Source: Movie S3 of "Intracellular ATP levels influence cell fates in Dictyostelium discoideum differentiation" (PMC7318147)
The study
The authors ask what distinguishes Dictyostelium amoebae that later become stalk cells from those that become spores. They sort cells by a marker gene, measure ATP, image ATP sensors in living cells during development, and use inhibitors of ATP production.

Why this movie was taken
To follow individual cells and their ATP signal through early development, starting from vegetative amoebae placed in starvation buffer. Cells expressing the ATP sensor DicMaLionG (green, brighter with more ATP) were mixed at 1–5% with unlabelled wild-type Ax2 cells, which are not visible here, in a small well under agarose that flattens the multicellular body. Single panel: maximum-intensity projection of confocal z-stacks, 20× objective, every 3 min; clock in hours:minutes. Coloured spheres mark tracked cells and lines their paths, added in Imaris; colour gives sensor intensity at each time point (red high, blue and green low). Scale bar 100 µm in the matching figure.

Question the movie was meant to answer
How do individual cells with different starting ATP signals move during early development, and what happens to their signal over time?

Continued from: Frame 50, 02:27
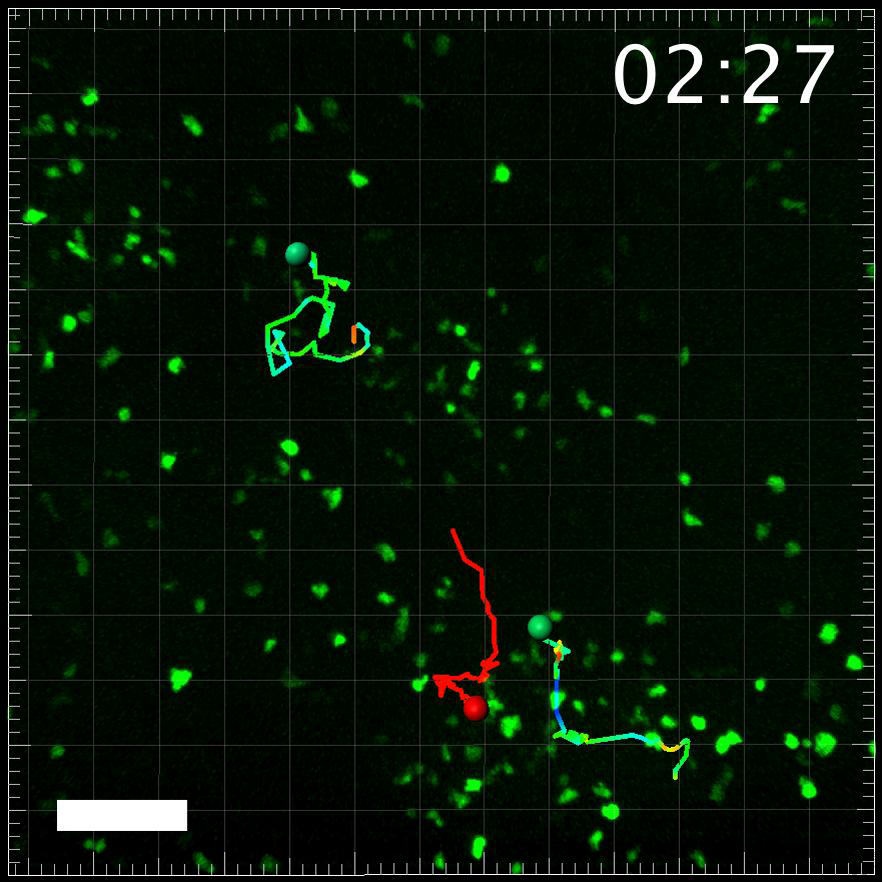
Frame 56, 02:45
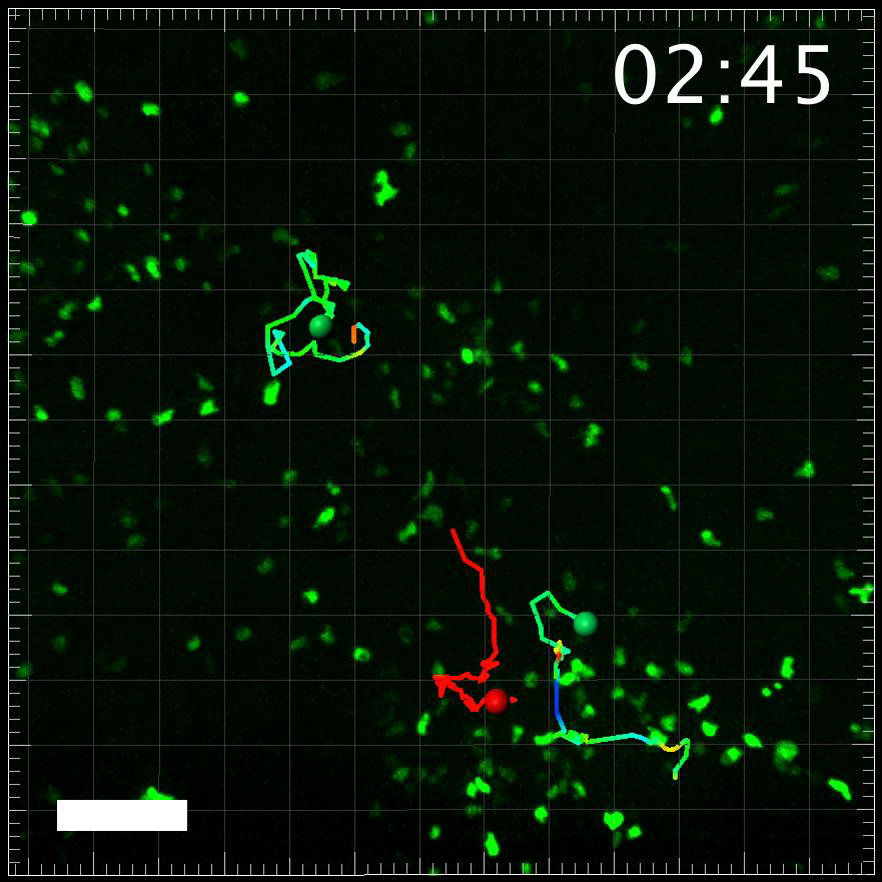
The amoebae remain in the exploratory phase, and both lower-signal cells now crawl further without a lasting loss of signal, so the ATP demand of crawling probably stays within what their mitochondria can supply. The second cell backtracks about 60 µm toward ground it has already covered, fastest around 02:30–02:33, and is slightly brighter, near intermediate, during that run than after it slows. The third curves through about 70 µm, mostly before 02:36, brightens slightly at 02:36 and slips back. Both dim a little by 02:39, but a single small shared dip could be chance or an imaging fluctuation, so it is weak evidence for coordination.

The first cell advances about 30 µm by 02:36, then backs up roughly half that distance, still at the top of the scale. Two bright neighbours converge, touch by 02:42 and remain together at 02:45. This could be early adhesion or a chance meeting; no stream or shared heading accompanies it.

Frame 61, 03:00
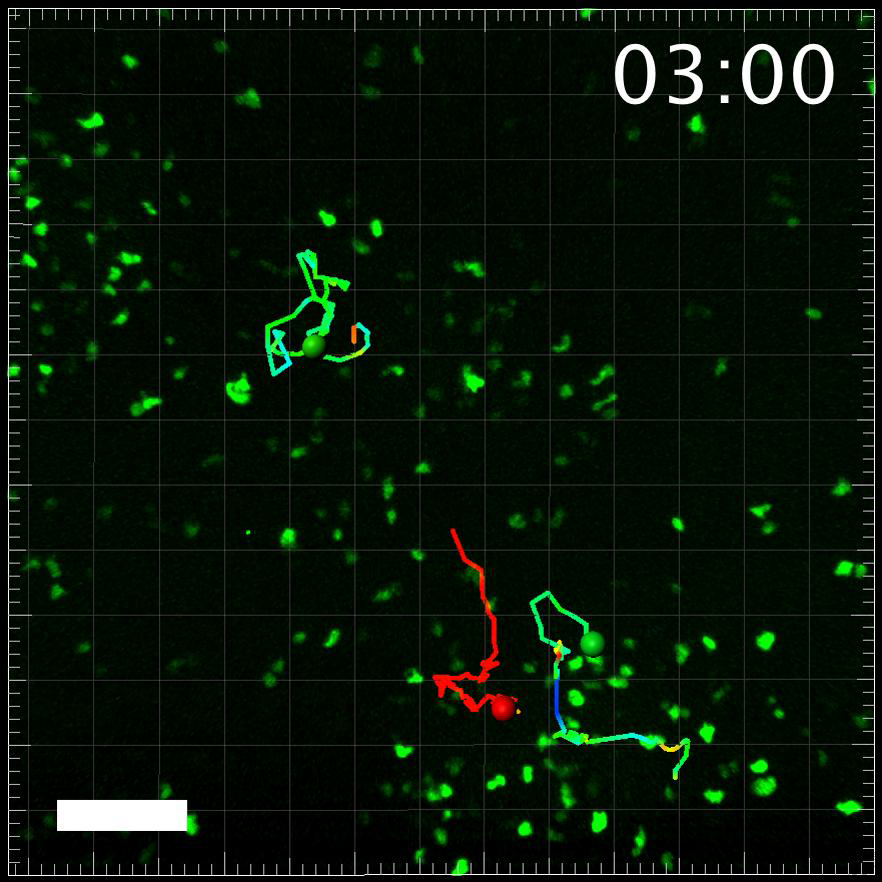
The amoebae are still in the solitary phase at 3 h, and the first cell falls below the top of the sensor scale for the first time, to high at 02:51 during its quickest step of about 15–20 µm. It is back at the top by 02:54 as it retreats roughly 10 µm. A burst of actin work could draw ATP down briefly, but one time point could equally reflect the cell thinning as it stretches. The second cell is at its brightest for this interval at that same moment, so a field-wide dimming is unlikely.

The second creeps about 20 µm by 02:51 and then stalls, while the third covers about 15 µm, mostly in the first 3 minutes. Both settle slightly brighter, near intermediate, which fits supply keeping pace with modest crawling.

The two neighbours that had met appear to separate by 02:57, favouring a chance meeting over lasting adhesion. The loose row of neighbours beyond the third cell's starting point also thins out by 03:00, so that crowding was temporary and did not become a stream.

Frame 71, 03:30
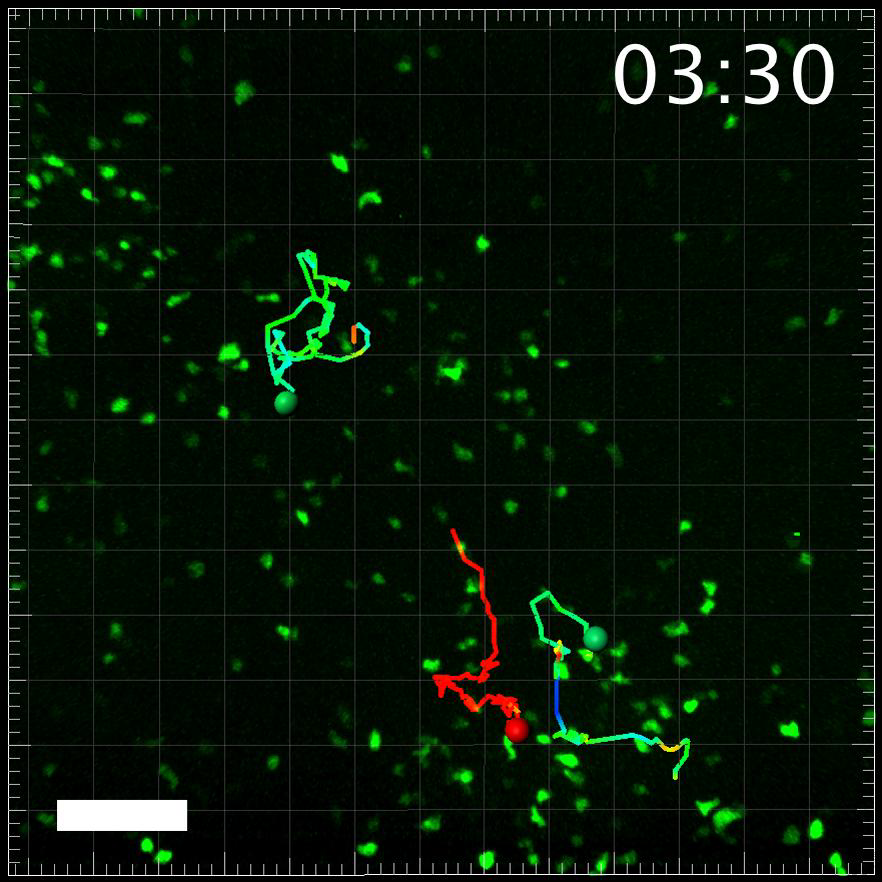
The amoebae are still exploring singly, and two tracked cells change signal in opposite directions, which again points to cell-by-cell control rather than a shared metabolic cue. The second cell dims from intermediate to low at 03:15. It covers about 25 µm in the first 9 minutes, then turns, and is dimmest during a further step of about 12 µm. By 03:18 it is back at low-intermediate, and it holds close to that through another 25 µm or so of movement after 03:24. The low was therefore brief, and ATP supply lagging behind demand, thinning or a change in depth could each explain it.

The third cell makes almost no net progress. It brightens to well above intermediate at 03:03 and stays somewhat above intermediate through most of the time to 03:15. It is unmarked at 03:21 and 03:24, still near intermediate at 03:27, and then drops to low-intermediate by 03:30 with a step of only about 3 µm. Standing still therefore does not secure a high signal.

The first cell creeps about 20 µm at the top of the scale, so its dip at 02:51 was short-lived. Labelled neighbours remain scattered, with no sustained stream at 3.5 h.

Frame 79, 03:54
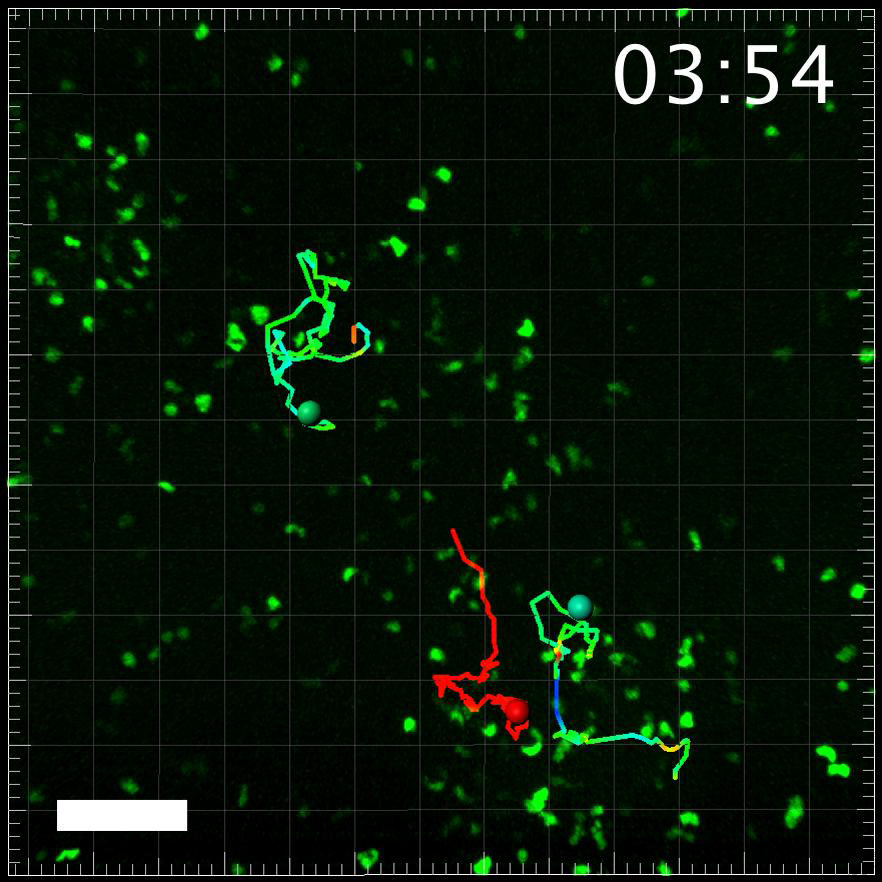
The amoebae are still in the exploratory phase near 4 h, and the third cell's signal rises and falls within 24 minutes without tracking its speed. Its signal climbs from low-intermediate to somewhat above intermediate by 03:45 as it creeps about 35 µm. It then turns back at a similar pace and dims to low by 03:54. The peak lies close to where it jumped to the top at 02:06, beside labelled neighbours, which favours overlap with those cells as a contributor to both rises, although a real ATP swing remains possible.

The second cell also peaks at 03:45, near intermediate, after about 40 µm of crawling, then backs up roughly 20 µm and dims a little. This shared timing could be chance or a small imaging fluctuation, so it is weak evidence for a common cue. The first shuffles within about 20 µm, still at the top.

A few neighbours to the side of the third cell line up loosely by 03:54. Earlier lines dispersed, so this is not yet a stream.

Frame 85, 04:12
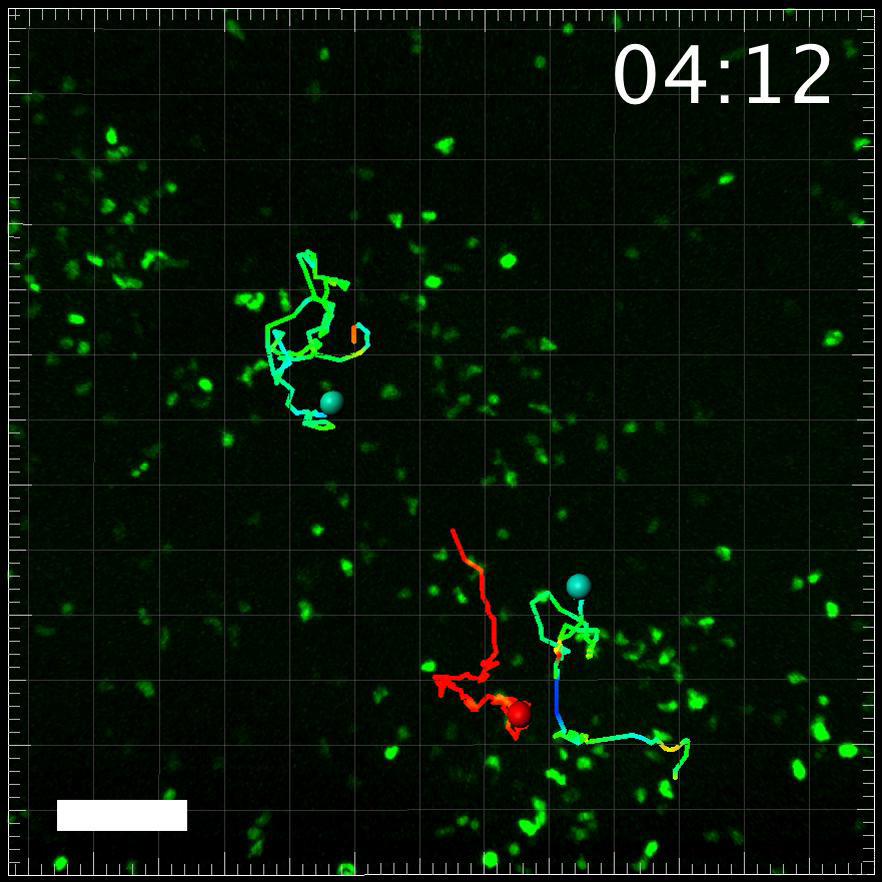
The amoebae remain solitary past 4 h, and the second cell's signal dips and partly recovers around a short move. It dims from low-intermediate while almost stationary, is already low by 04:03, and stays there through 04:09 as it advances roughly 15–20 µm. By 04:12 it has stopped advancing and brightened slightly. Because the fall starts before the move, crawling alone does not explain it. ATP could be going to other work or supply could have slipped, but thinning before protrusion would also dim the projected sensor.

The third cell creeps about 15 µm away from its labelled neighbours, staying low apart from a slight rise at 04:03. Its lack of another bright spell there fits overlap as a contributor to the earlier peaks, without excluding real ATP swings. The first shuffles within about 10 µm, still at the top.

The loose line beside the third cell has dispersed, and bright neighbours farther off that came together have separated, so contacts still look transient.

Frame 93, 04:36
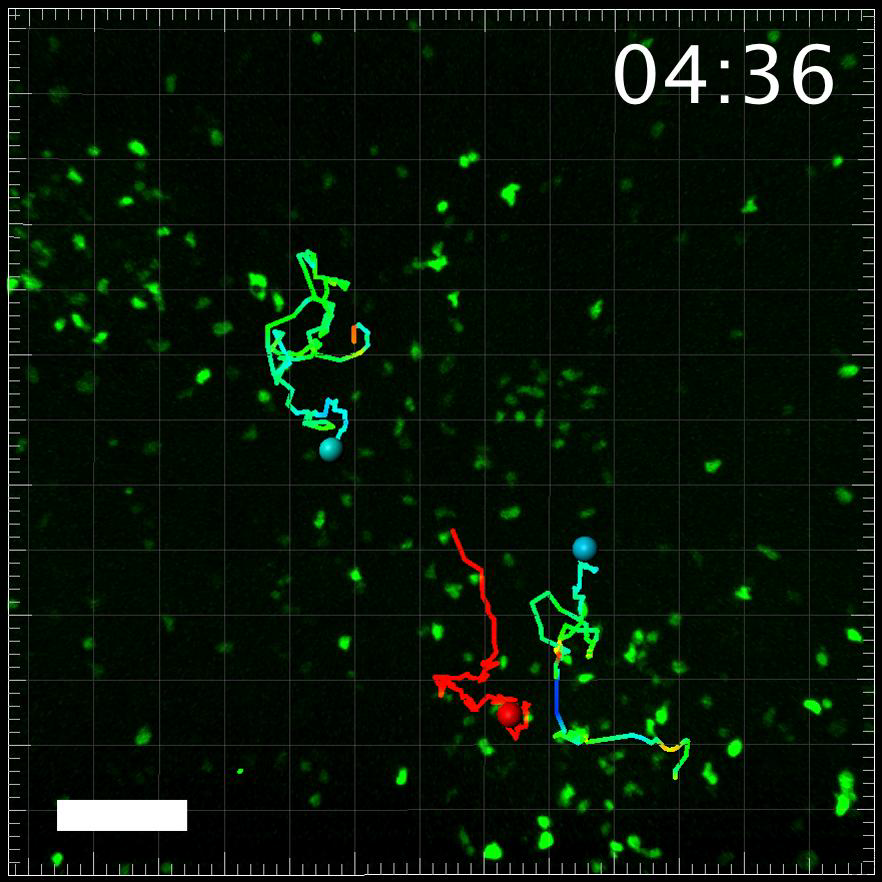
The amoebae are still exploring singly past 4.5 h, and the third cell's ATP signal flickers over minutes without a consistent cost of crawling. It advances about 15 µm by 04:15 at a steady low-intermediate level, then nearly stalls. It dims to low when it sidesteps about 10 µm at 04:24, is back by 04:27, and dims again with another short step at 04:36. Brief thinning as it extends could explain such short dips as well as a transient ATP draw.

The second cell dims while creeping slowly, reaching low by about 04:27. It recovers partly by 04:33 and holds most of that through its quickest step, about 15–20 µm, so its fall again precedes the faster movement. The first shuffles within about 15 µm, still at the top of the scale.

Bright neighbours cluster near the field's edge by 04:36. Earlier groupings dispersed, and with no shared heading this is not yet a stream.

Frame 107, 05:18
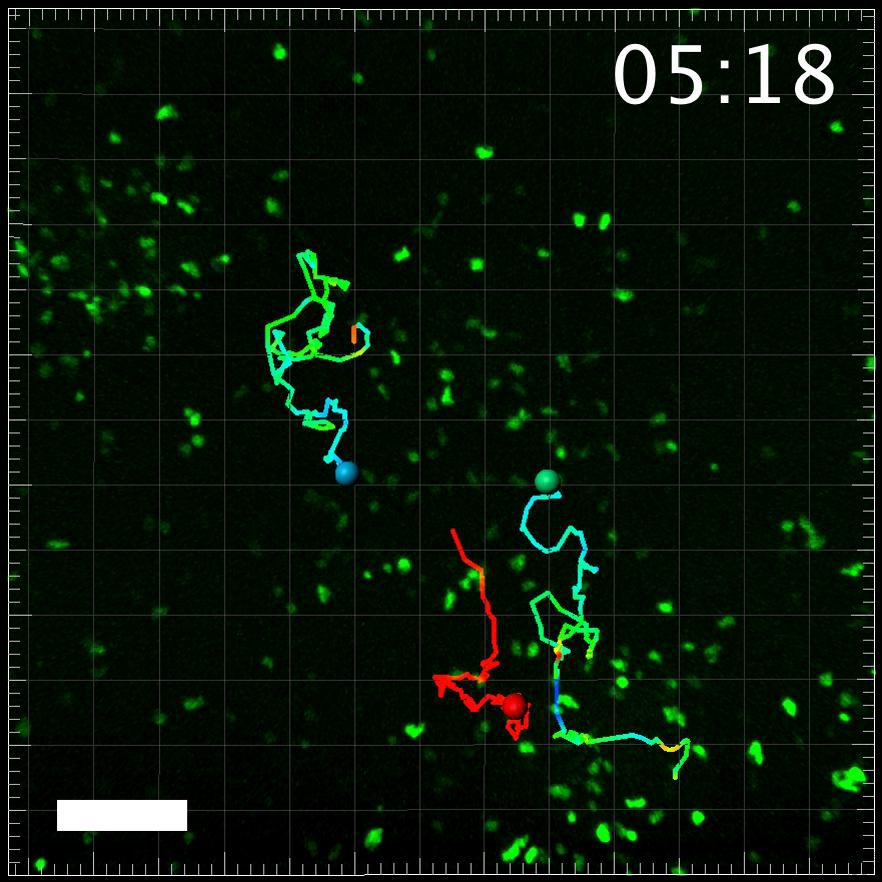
Regional gathering begins in this interval, although none of the three tracked cells takes part. Far from them, labelled amoebae collect into a rounder patch: about 20 lie within 80 µm of its centre near 04:36 and about 26 by 05:12, while the surrounding ring thins. This is soon after cAMP waves usually start in other work, around 4 h (PMC10027319), so a local aggregation centre is the likely cause. Waves and unlabelled cells cannot be seen here, however.

The third cell makes one of its longest excursions, curving through more than 100 µm with only a short pause near 05:00. Its signal rises from low to low-intermediate by 04:42, then wavers between these levels. It is low again at 05:06, 05:09 and 05:15, and brightens towards intermediate only at 05:18. Sustained crawling thus neither drains its signal steadily nor raises it.

The second cell brightens slightly by 04:42, fades as it shuffles, then covers about 15–20 µm after 04:57 and ends low. The fade begins before that move, as in its earlier dips, so ATP use other than crawling, weaker supply or cell thinning remain possible. The first stays within about 15 µm at the top of the scale. A loose line of neighbours near 04:57 soon disperses.

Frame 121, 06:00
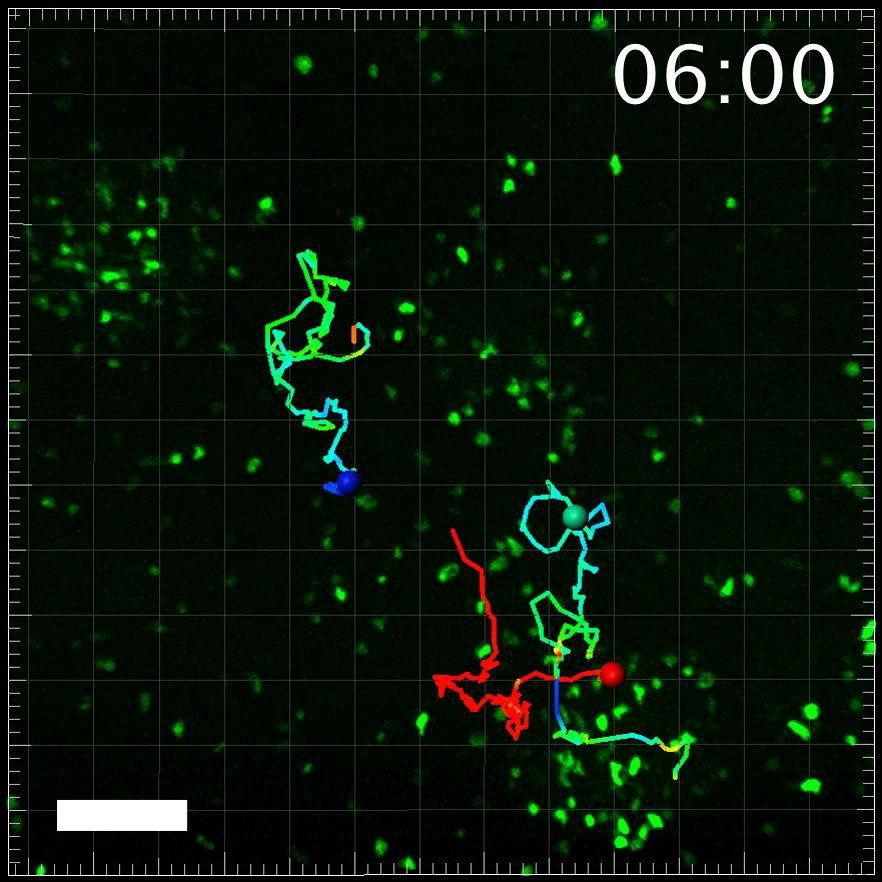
Gathering spreads as the population nears 6 h. The far patch grows slightly and its surroundings empty, and a second patch now forms near the first cell, where labelled amoebae within 80 µm of its centre rise from about 13 to 18 by 05:27–05:42. The patches start at different times, which fits separate local aggregation centres driven by cAMP relay. There are no clear streams, but with so few cells labelled thin streams could be missed, and waves cannot be seen.

The first cell ends its long stall and crawls about 80 µm, fastest before 05:45, to the edge of the nearby patch. This persistent run fits emerging chemotaxis. Its signal dips to high for one time point, 05:27, as it sets off but otherwise stays at the top of the scale, so ATP supply probably keeps pace.

The second cell shuffles within about 20 µm yet falls to the bottom of the scale by 05:27 and stays close to it. That lasting fall without a run favours weaker supply, other ATP use or sustained thinning over locomotor cost. The third turns back and makes a small loop, dims near 05:45 and recovers to low-intermediate, so any guidance is not yet shared by all.

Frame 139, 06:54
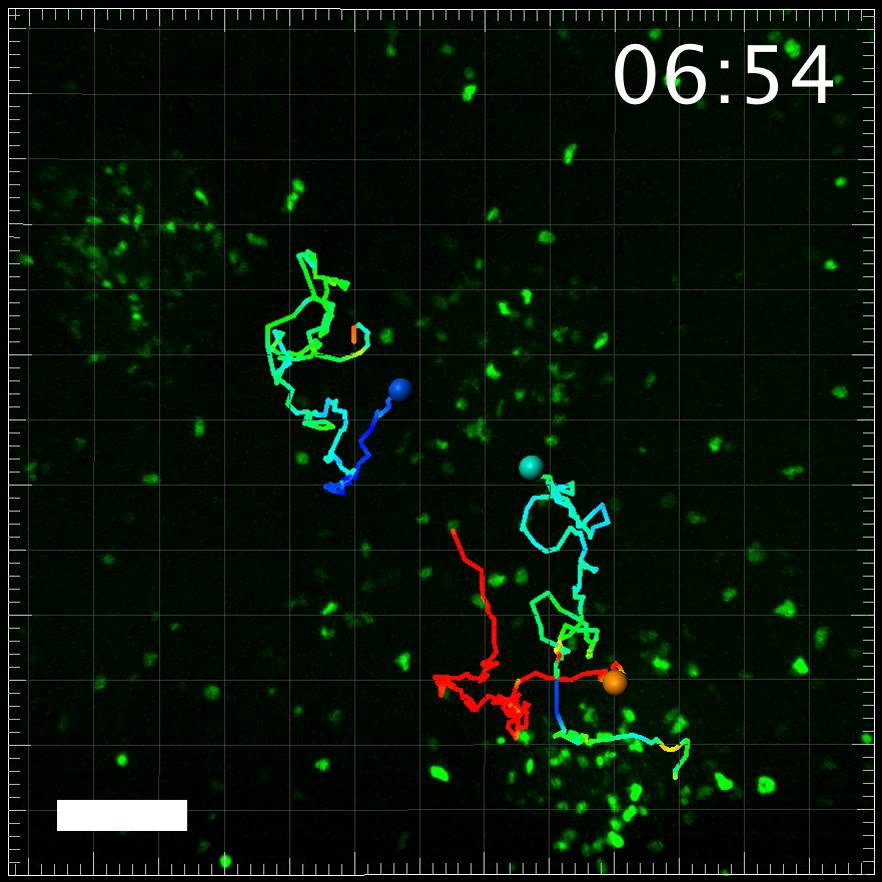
The amoebae continue to gather regionally at nearly 7 h, and the two lower-signal cells now converge on a loose central patch from different sides. The second cell leaves its stall and runs about 80 µm, fastest after 06:27. The third shuttles back and forth until about 06:27, then edges on, ending about 50 µm from where it began. Their headings differ by roughly 70°, yet each brings the cell closer to the same patch, as expected if cAMP-guided chemotaxis is emerging. That patch itself fills in around 06:27, from about 15 to 20 labelled cells within 80 µm of its centre. The patch near the first cell seems more compact and its fringe thinner, but no streams link the patches.

The second cell started this run from the bottom of the scale and brightens slightly by 06:36, so a low signal does not prevent persistent crawling. The first cell instead dims from the top to upper-intermediate by 06:36–06:45, then partly recovers, while moving only about 10 µm. This longer dip is not explained by locomotion; other ATP use, reduced supply or thinning could contribute, but the second cell's rise argues against field-wide dimming.

